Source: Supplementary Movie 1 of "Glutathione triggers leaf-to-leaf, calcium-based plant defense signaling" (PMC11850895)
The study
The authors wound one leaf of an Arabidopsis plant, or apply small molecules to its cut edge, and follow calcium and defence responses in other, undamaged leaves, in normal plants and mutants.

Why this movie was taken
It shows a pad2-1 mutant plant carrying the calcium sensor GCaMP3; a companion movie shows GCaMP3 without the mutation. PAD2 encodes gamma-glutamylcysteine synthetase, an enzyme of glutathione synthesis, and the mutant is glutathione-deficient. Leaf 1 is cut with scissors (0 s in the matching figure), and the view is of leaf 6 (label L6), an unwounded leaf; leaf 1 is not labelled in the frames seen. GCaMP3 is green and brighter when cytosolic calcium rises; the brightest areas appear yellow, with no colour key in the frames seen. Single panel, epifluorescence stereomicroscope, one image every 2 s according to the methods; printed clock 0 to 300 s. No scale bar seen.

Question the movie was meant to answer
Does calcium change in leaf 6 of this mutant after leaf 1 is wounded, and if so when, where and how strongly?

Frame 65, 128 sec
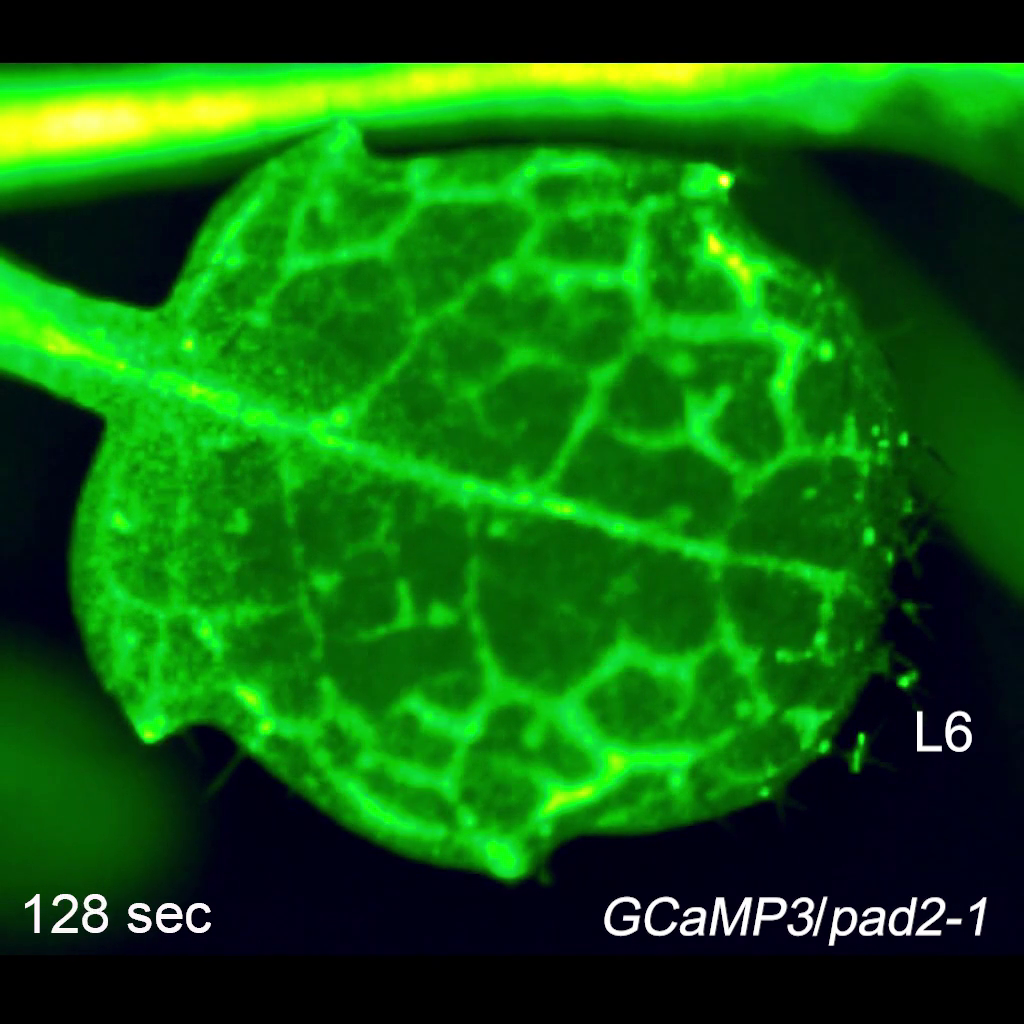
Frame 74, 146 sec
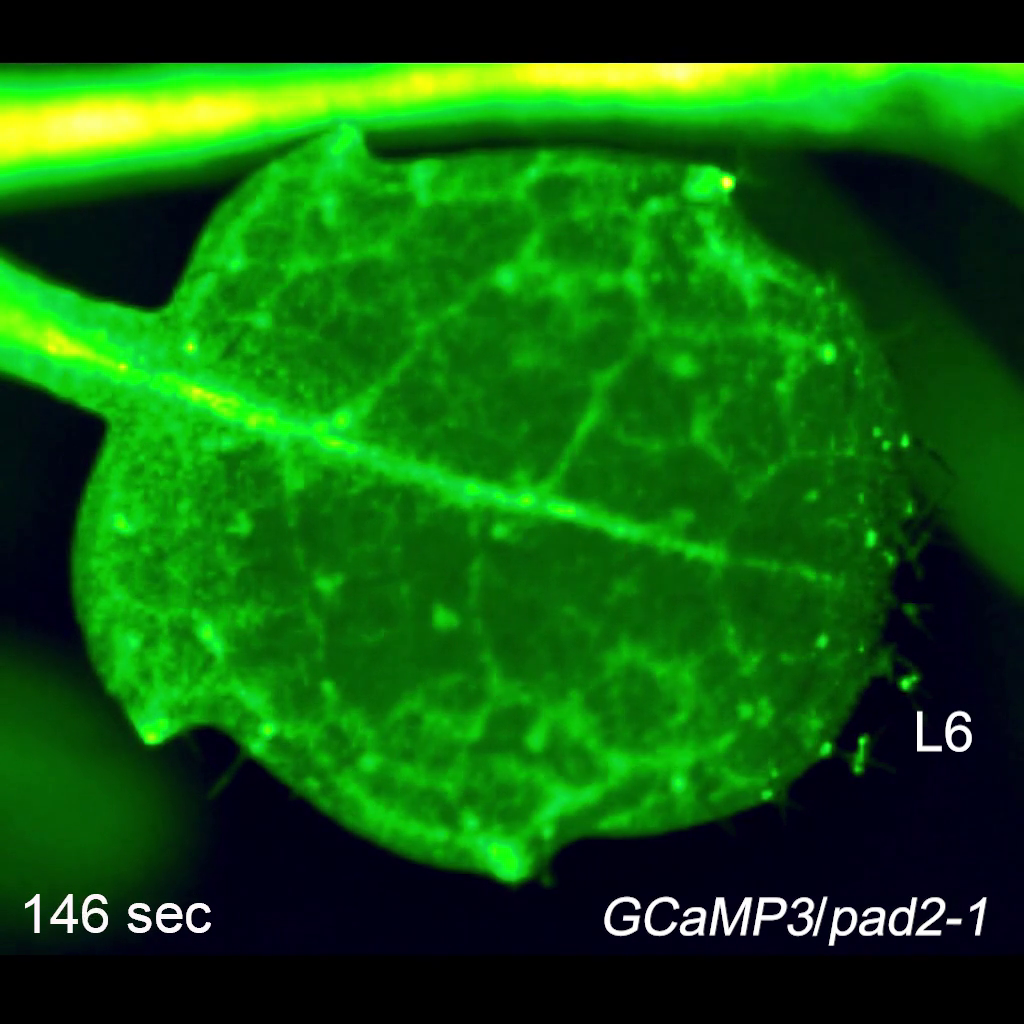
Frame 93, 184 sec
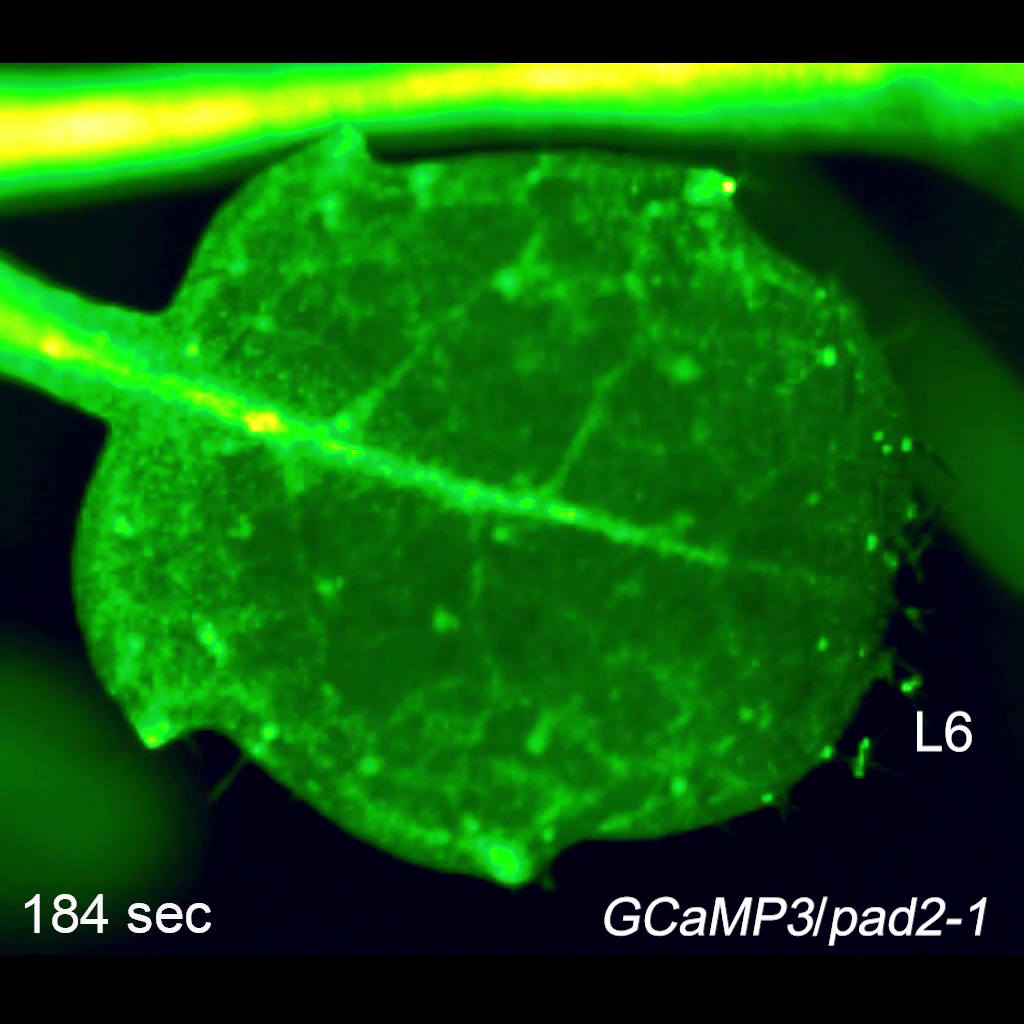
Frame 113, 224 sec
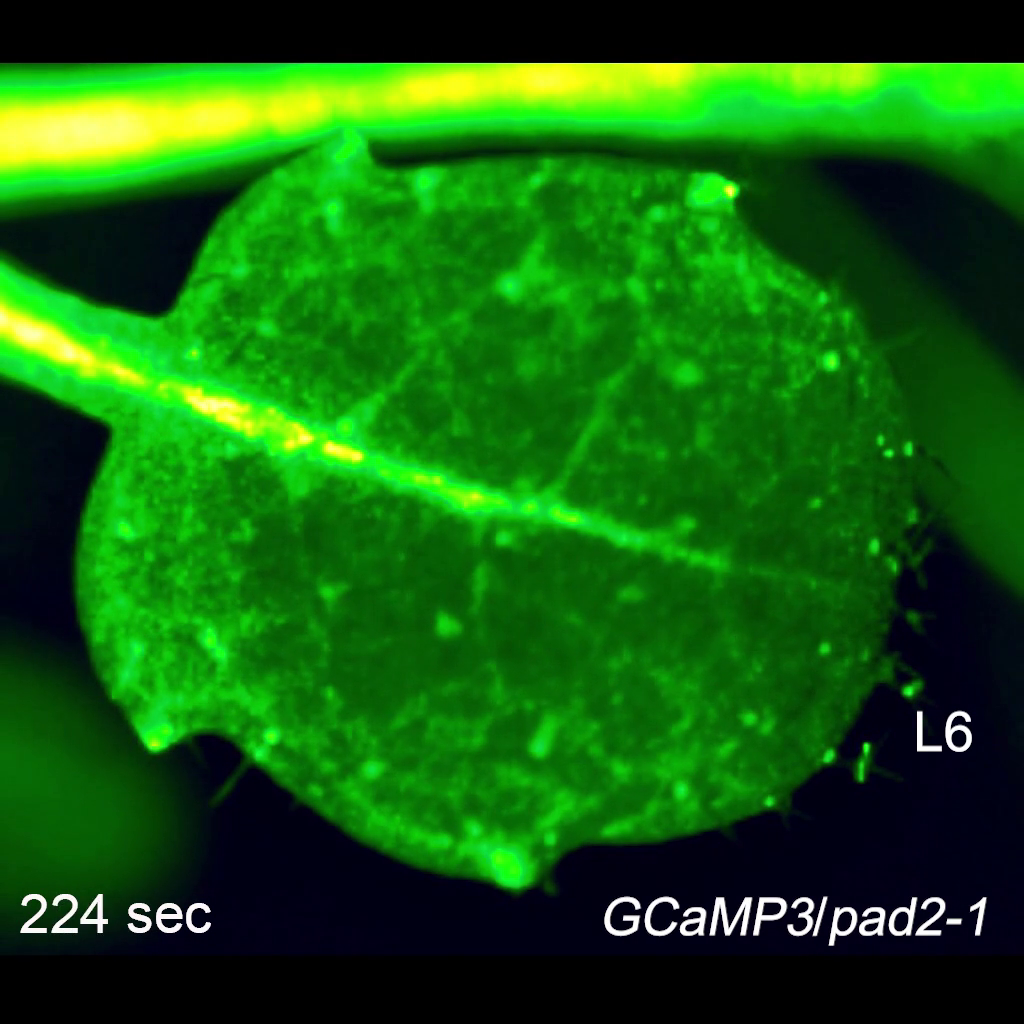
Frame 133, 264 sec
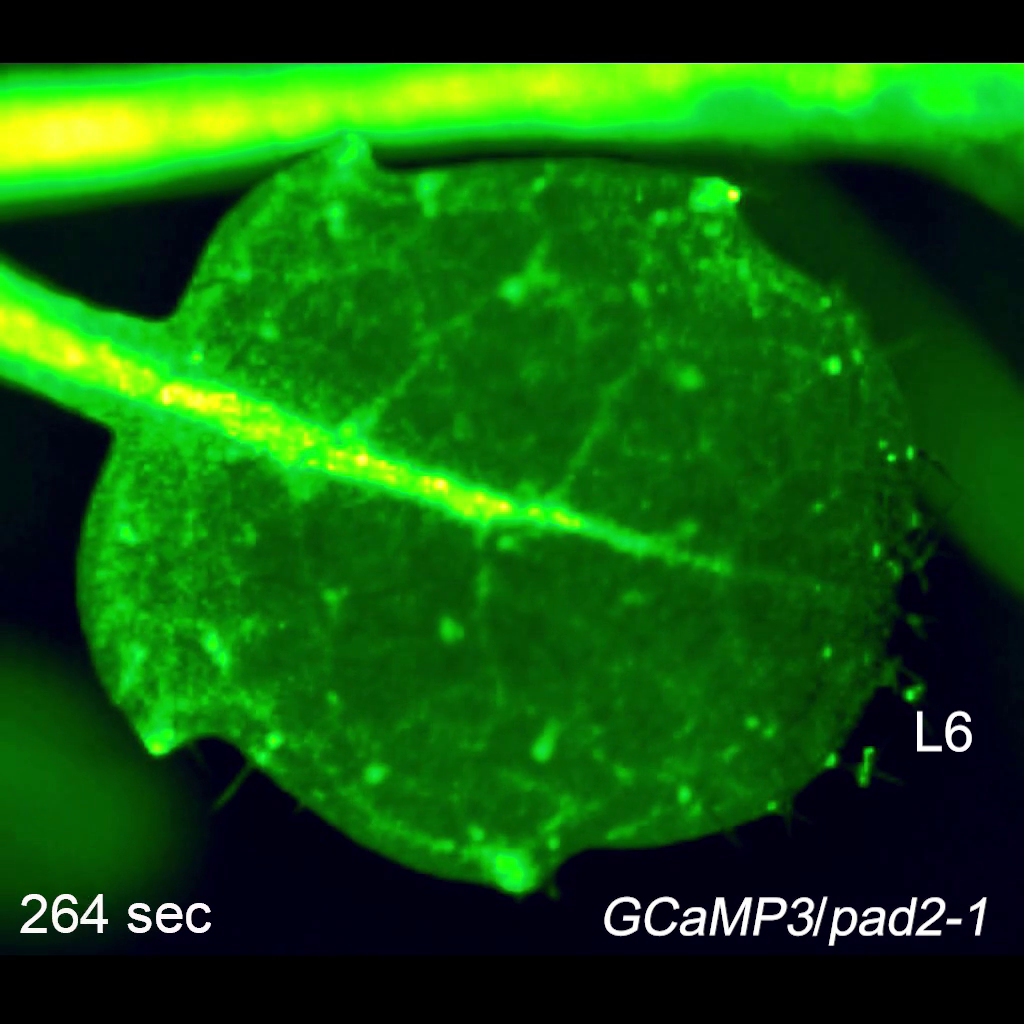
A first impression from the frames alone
Main strand reactivates and stays high while the veins it feeds fire once and recover. Frames: minor veins rise and fall within tens of seconds and are faint by 146-184 s, whereas the petiole strand and proximal midrib climb again from about 114 s, strengthen from about 190 s and are still high at 300 s. The later, brighter main-strand rise triggers no second sweep in the loops. Inference: the loops may be refractory, the late rise may lie in cell types not continuous with minor veins, or fast electrical and slow chemical inputs may be distinct. A persistent main vein also occurs in wild type, so the unexplained part is the failure to re-excite the branches.

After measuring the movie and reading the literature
Wounded mutant's late calcium stays in main vein
In the one glutathione-deficient Arabidopsis leaf filmed, calcium in the small veins pulses once and fades, while a later, slower rise builds in the main vein and creeps only a short way outwards; in two normal leaves most or all of the small-vein regions rise a second time, though in one of them the leaf tip hardly does.

Nothing here can test cause: there is one wounded pad2-1 movie, with no second wound, electrode or cell marker. What follows is what one leaf shows, set against two wild-type leaves.

The observation holds. Minor veins pulse once, peaking at 114 s, and over 73 tiles their contrast changes by a median of +1.3 units after 190 s, against a peak of about 120; one tile, beside the midrib, rises by more than 20. The petiole and proximal midrib rise from about 112 s and end 150-210 units up. 'Reactivates' is too strong, because the upstream strand barely took part in the first wave. The petiole also falls back from its maximum at 238 s.

The late signal is a different kind of movement. The first wave ran along the midrib at about 22 px/s; the late front is patchy, about 2.7 px/s along and 0.16 px/s sideways. The strip truly broadens, even when clipping is negligible, and it enters three of five traced side veins for a short distance. So no conducted wave is being blocked at the junctions.

In wild type the late main strand is ordinary, 2 of 2. The branches differ: in Movie 2, 57 of 74 tiles rise a second time, against 1 of 74 in the mutant, and 14 of 25 against 1 of 24 when first peaks are matched. Movie 8 zone means also rise again. This counts against a general refractory period. It has limits: displays are not calibrated between movies, and only 10 of 27 tiles in the distal third of Movie 2 rise again.

The best description is the known fast vascular wave followed by a slow phase (Bellandi 2022), the slow phase being weak here and held to the main strand. Two measurements do not fit neatly. Our front does not slow, as Bellandi's does, and wild-type vein cores rise again together with their flanks. Reduced agonist supply is a guess.

The paper prints the pattern without discussing it in the passages I read: bright midrib with dark loops in Fig. 1f, and no second rise in the pad2-1 mean in Fig. 1g. Its ROI is the whole leaf, which merges the two compartments. The glr3.6 mean trace also lacks a second rise, so this is not particular to glutathione. CNGC2/4 mutants are a near parallel. What is left as new is the split by vein order in one mutant leaf. Measuring vein orders separately in the 16 recorded pad2-1 plants would settle whether it is general.

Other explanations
1. Refractory branches. For: no second sweep. Against: in wild type, branches with equal or larger first peaks rise again within about a minute. Added Glu (n=5) or GSH (n=7) gives large leaf 6 responses in pad2-1, but 30 min after pre-cutting, so it says nothing about 200-300 s. The deciding test, a second wound at 200-300 s, was not done. A refractoriness specific to the mutant remains open. 0.12.
2. Different cell type around the midrib. For: the strip broadens and becomes granular. Against: nothing direct. No cell marker, so untested. 0.15, and compatible with the favoured account.
3. Fast electrical and slow chemical inputs. For: about eightfold axial speed difference. No electrode; untested and not separable from the favoured account.
4. Ordinary variation in strength or leaf stage, not genotype. For: one mutant plant, wide SDs in Fig. 1g, and the tip of wild-type Movie 2 also scarcely rises again (means 31 to 40). Against: Fig. 1g means and amplitude-matched tiles. 0.12 as the sole account.
5. Artefact (drift, focus, glare, clipping, display). Against: sharp registered midrib; interveinal tissue -1 at the end; broadening present when clipping is 1%. Shared dips near 190 and 260 s of about 10 units are present. 0.03.

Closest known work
Nearest: PMC9586480 (Bellandi 2022, opened in passages): after wounding, a fast vascular wave, then a slower distal wave leaving the veins and slowing with time. Same: two phases and slow spread from a vein. Differs: seedling/cotyledon work, no glutathione mutant, vein orders not compared in the passages read; our front does not visibly slow.
PMC12411437 (CNGC2/CNGC4 2025, opened in passages): after root wounding, normal midrib peak but reduced spread from first-, second- and third-order veins in cngc2-1 and cngc4-1. Same: signal in the vein, failure in the blade. Differs: width of spread, not loss of a second rise; another gene.
PMC10828190 (Ricca assays 2023, opened in passages): GSH and GSSG in the xylem trigger depolarisation in a distant leaf. Same: glutathione as elicitor. Differs: electrodes, no imaging by vein order.
PMC11850895: the source, opened; its Fig. 1f and 1g print the pattern.
Left as new: only the separation by vein order, in one pad2-1 leaf.

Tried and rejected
Hidden second rise in the loops: rejected by local contrast, 1 of 73 tiles. Weak first wave as the whole reason: tested with amplitude-matched tiles; not supported, but the displays are uncalibrated. Broadening as scaled blur or clipping: rejected. Slowing, diffusion-like front: looked for, not found. A general refractory period: counted against by wild type. Loops not yet reached by the slow front: true at 0.16 px/s, but wild-type loops do not wait for it. Pre-wound frames left out because registration across the jolt was unreliable. Movie 8 saturates early, has late display steps and residual drift of up to 12 px, so only its zone means were used and its tiles were not counted.

